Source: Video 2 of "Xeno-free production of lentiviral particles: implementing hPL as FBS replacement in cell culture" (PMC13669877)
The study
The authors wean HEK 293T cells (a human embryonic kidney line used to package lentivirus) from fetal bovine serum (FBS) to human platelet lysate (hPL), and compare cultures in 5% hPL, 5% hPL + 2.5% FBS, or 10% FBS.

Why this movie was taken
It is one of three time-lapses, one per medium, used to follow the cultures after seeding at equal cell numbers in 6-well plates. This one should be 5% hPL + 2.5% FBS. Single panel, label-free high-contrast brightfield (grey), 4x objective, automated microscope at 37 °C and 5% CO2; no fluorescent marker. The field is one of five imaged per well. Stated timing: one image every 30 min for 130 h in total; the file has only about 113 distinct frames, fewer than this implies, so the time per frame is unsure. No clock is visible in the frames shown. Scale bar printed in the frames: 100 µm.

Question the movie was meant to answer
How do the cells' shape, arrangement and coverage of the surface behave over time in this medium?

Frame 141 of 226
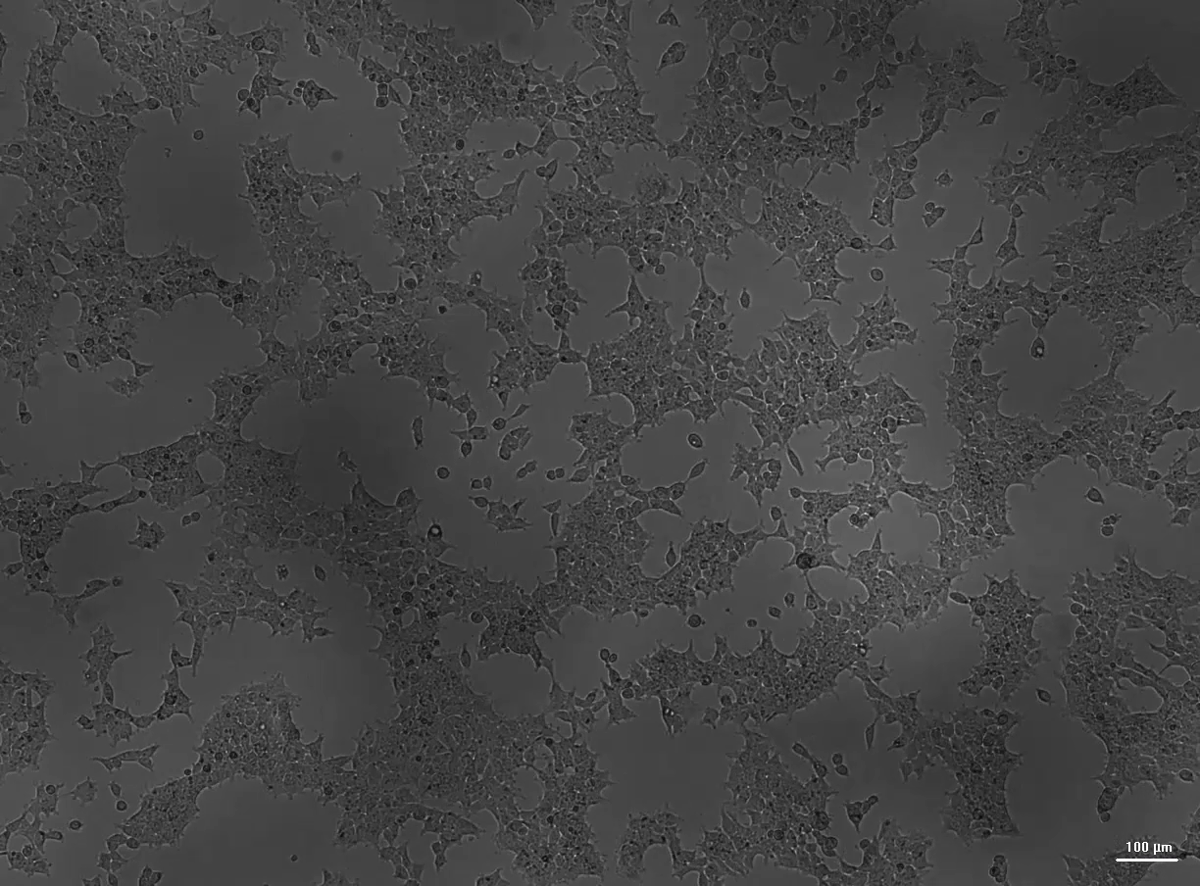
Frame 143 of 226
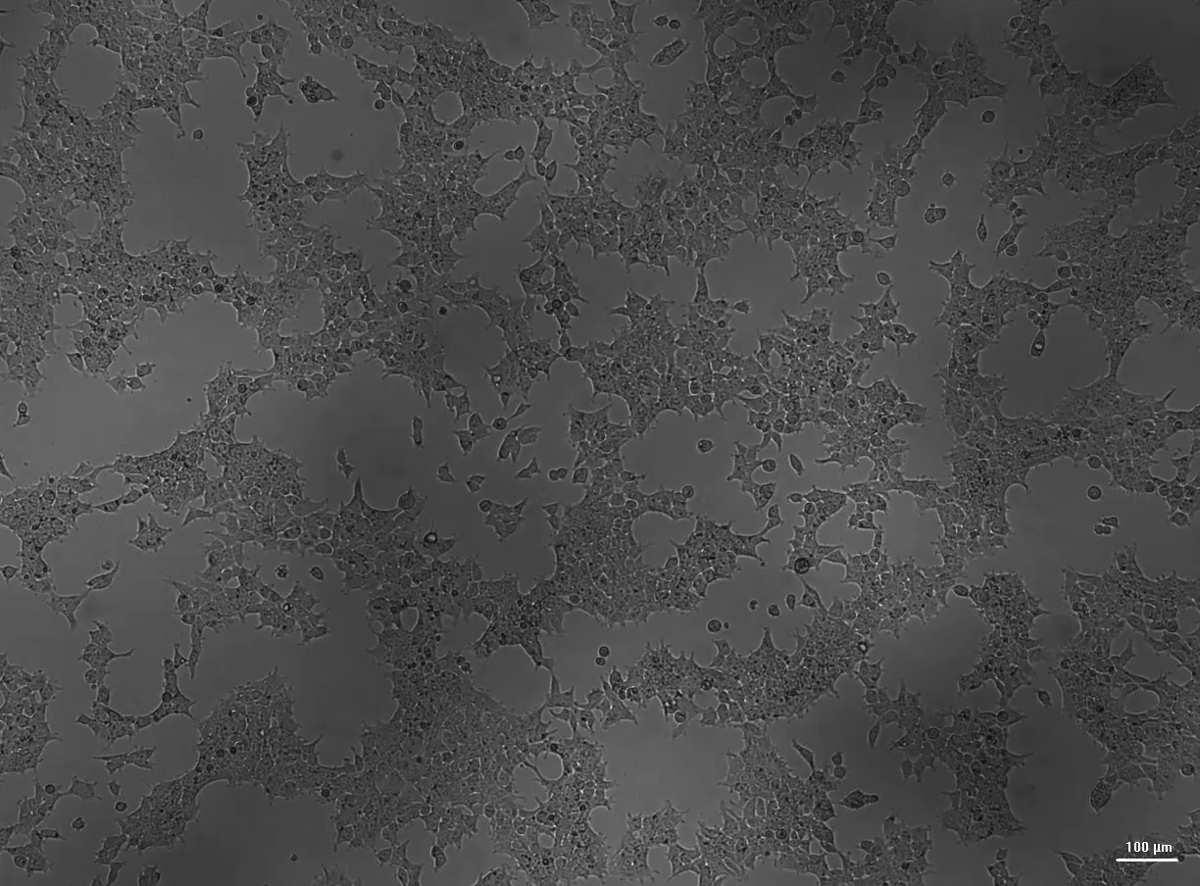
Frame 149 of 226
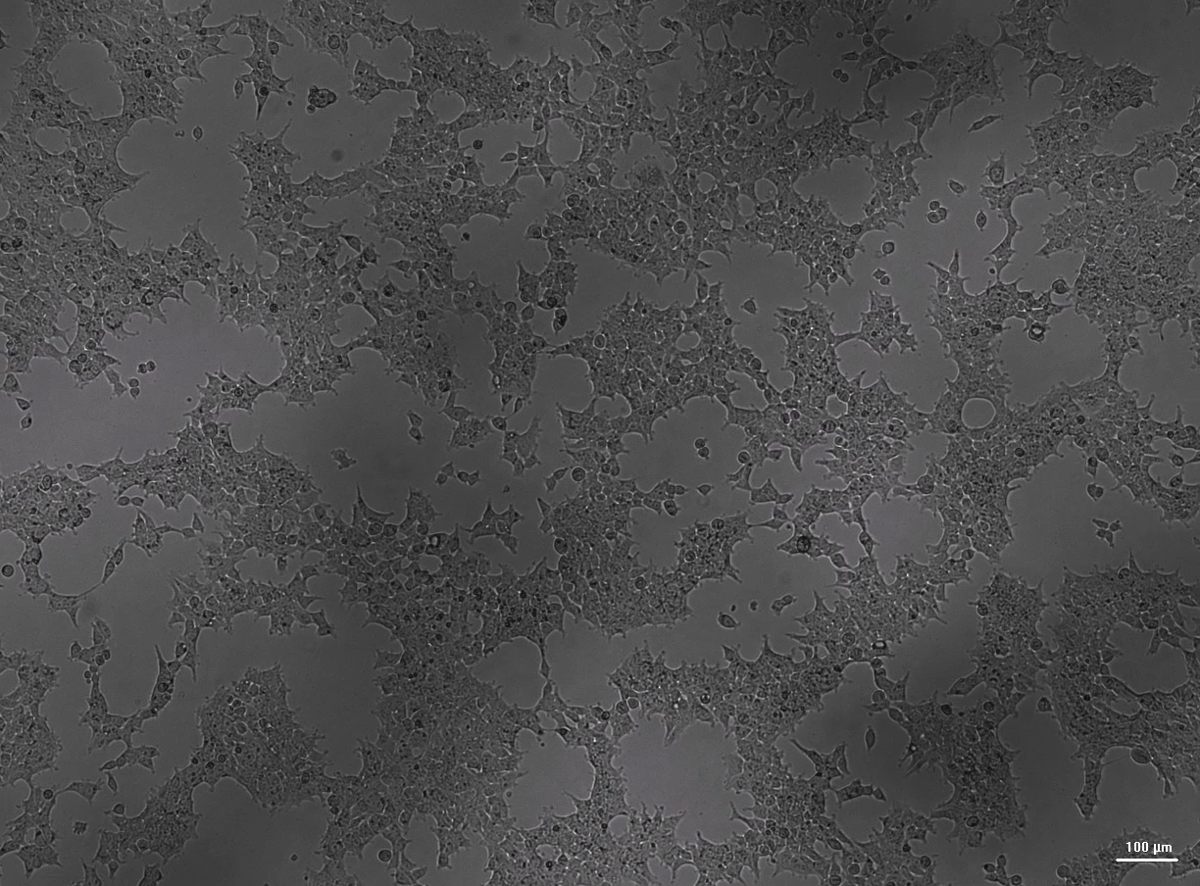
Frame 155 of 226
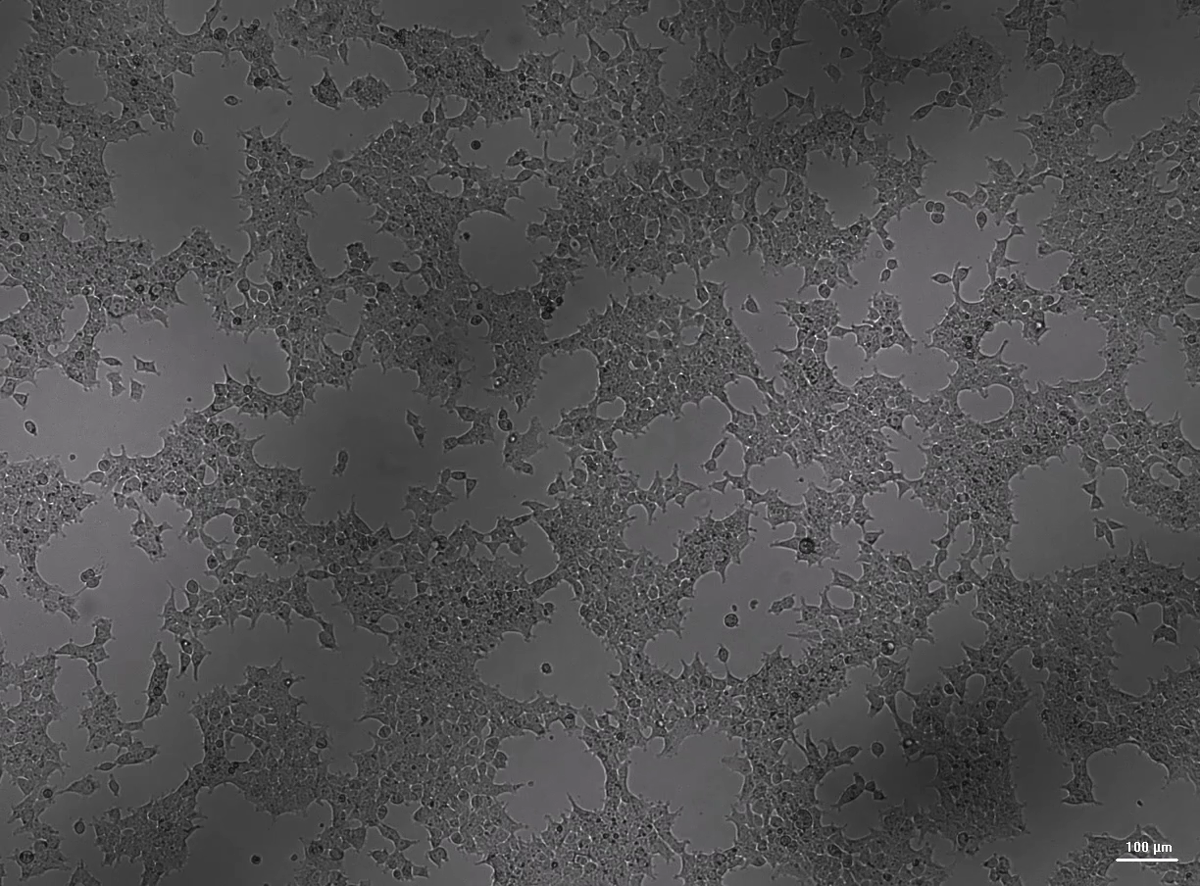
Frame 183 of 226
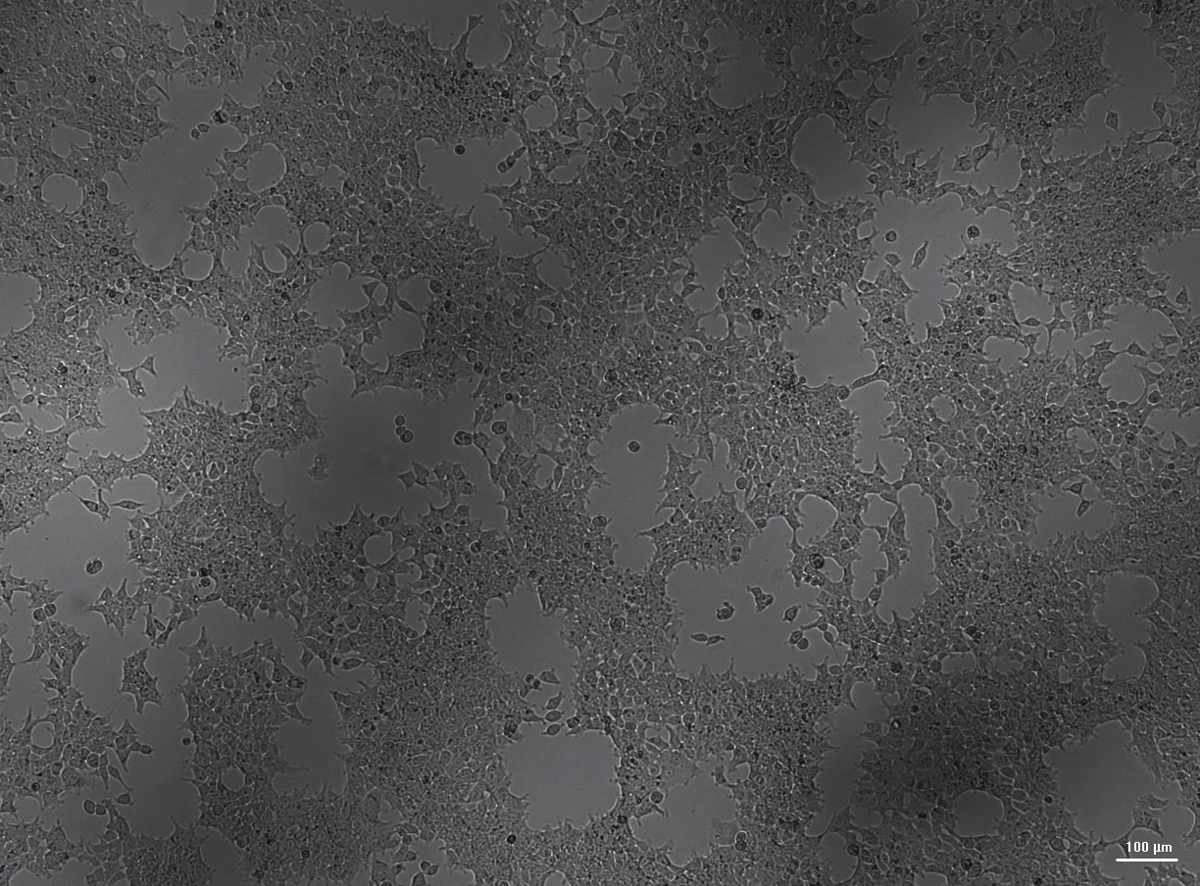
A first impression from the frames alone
One hole in a cell band opens, nearly heals, then reopens at the same site. The notes record a smooth-rimmed hole that appears between two images, grows to about 2,600 µm² (159), shrinks to about a seventh (173) and reopens to most of its peak (177). A simple wound would close once. Reopening suggests a local cycle: tension ruptures weak contacts, edge cells crawl in, and the immature contacts fail again. Alternatives are a dying cell, a mitotic cell loosening its contacts, or a poorly adhesive spot on the plastic.

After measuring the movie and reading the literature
A gap in a cell sheet drifts and pulses
One gap a few cells wide opens in a sheet of human kidney cells, drifts about 100 micrometres, shrinks to about a quarter of its size and widens again, but it does not heal and reopen in the same spot.

The cause of this event could not be tested: no force, myosin, adhesion or death marker was imaged, and local tissue flow could not be tracked. What follows is description, and the central event is one gap.

In a band of HEK 293T cells a round, smooth hole appears between frames 147 and 149. It grows to about 2,800 µm² at 159, falls to about 640 at 173 and returns to about 2,200 at 177 at the middle threshold; two other thresholds give the same course. The first reader saw a real change, though the dip is to about a quarter, not a seventh, and smaller dips occur at 161 and 181.

'Reopens at the same site' fails for this gap. In aligned images, with the jump at 159 corrected, it moves about 98 µm. The hole at 177 shares nothing with the first opening and 1.6% with that of 159, but contains 99% of the remnant at 173. So one gap moved and pulsed, with no full closure seen. Its upper rim shifted away while cells filled the lower side. A non-adhesive spot is unlikely, since cells cover the original place. No dead or dividing cell is seen beforehand, but a fast one could be missed.

How general is this? Shrinking and regrowing was found in 16/164 tracks in 5% hPL, 16/197 here and 11/96 in 10% FBS, some of them tracking errors. The full displacement is not typical: only 4 of 43 such tracks have less than 10% overlap between peaks, and 16 of 43 overlap by more than half. Only 36 of 457 tracks drift a diameter. Thus some other gaps may well pulse in place. New holes also fall on recently open ground slightly more than expected at the shortest lag (0.17 versus 0.12, p=0.01, uncorrected), but not at longer lags. I therefore reject a same-site cycle for this hole, not for all.

One feature is common: rims that have just filled in are rougher than rims that have just retreated, in 240 of 298 gaps. This fits protrusion on the filling side, but roughness is only shape.

The paper reports confluence and gaps in 5% hPL, said to be abolished by 2.5% FBS; the text read follows no single gap, and Figure 4 could not be opened. Monolayer holes that open and heal are known, nearest in PMC13469578. This is an ordinary member of that kind, with drift in one example left as possibly new.

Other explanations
1) Weak contacts rupture, cells crawl in, the same site ruptures again. Against for this gap: 0% overlap with the first opening, no full closure. Not excluded elsewhere: 16 of 43 shrink-regrow tracks overlap by more than half, but a track by construction never loses its gap. New openings on formerly open ground here: 0.169 versus 0.119 expected at lag 5 images (p=0.01, favouring this rival), 0.273 versus 0.272 at lag 10, 0.431 versus 0.427 at lag 15; 10% FBS p=0.06, 0.04, 0.55; 5% hPL p=0.26, 0.78, 0.88; nine tests, uncorrected. For this gap 0.07.
2) Poorly adhesive spot: against, cells cover the original spot. 0.03.
3) Dying or dividing cell: no dark round cell at the site at 141-147, only pale slits and a small ring; a fast event could be missed. 0.10 for the first opening.
4) Thin cell margins missed by the mask: they may deepen the dip at 171-173; as full explanation 0.05.
5) Handling: the jump at 159 precedes the smooth-to-spiky change and shrinkage, so a disturbance cannot be excluded for that step.

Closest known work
Nearest opened: PMC13469578 (passages), a model of spontaneous monolayer holes that are highly dynamical and can heal, with transient and persistent regimes. Same: spontaneous opening, growth, shrinkage. Differs: simulation of a confluent sheet. PMC6497229 (passages): spontaneous endothelial gaps with lifetimes and re-sealing; HUVEC junction gaps. PMC10008632 (passages): contractile holes in smooth muscle sheets, which go on to dewet. PMC12527913 (passages): crawling at convex, purse string at concave edges. Not opened, search result only: PMC4309897, PMC13212309. Left as possibly new: a HEK gap that drifts more than its diameter while pulsing, n=1; the search was limited.

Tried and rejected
Patch matching of tissue flow: correlations mostly 0.15-0.4, unusable, so tissue advection versus rim movement is not separated. Merging with the small gap above: mask does not detect it at 171-175, picture ambiguous. Site memory: small excess at short lag, not robust. Travel as the general rule: rejected, median drift is about half a diameter and 4 of 43 regrowing tracks are fully displaced. Speeds not given, since time per image is uncertain.

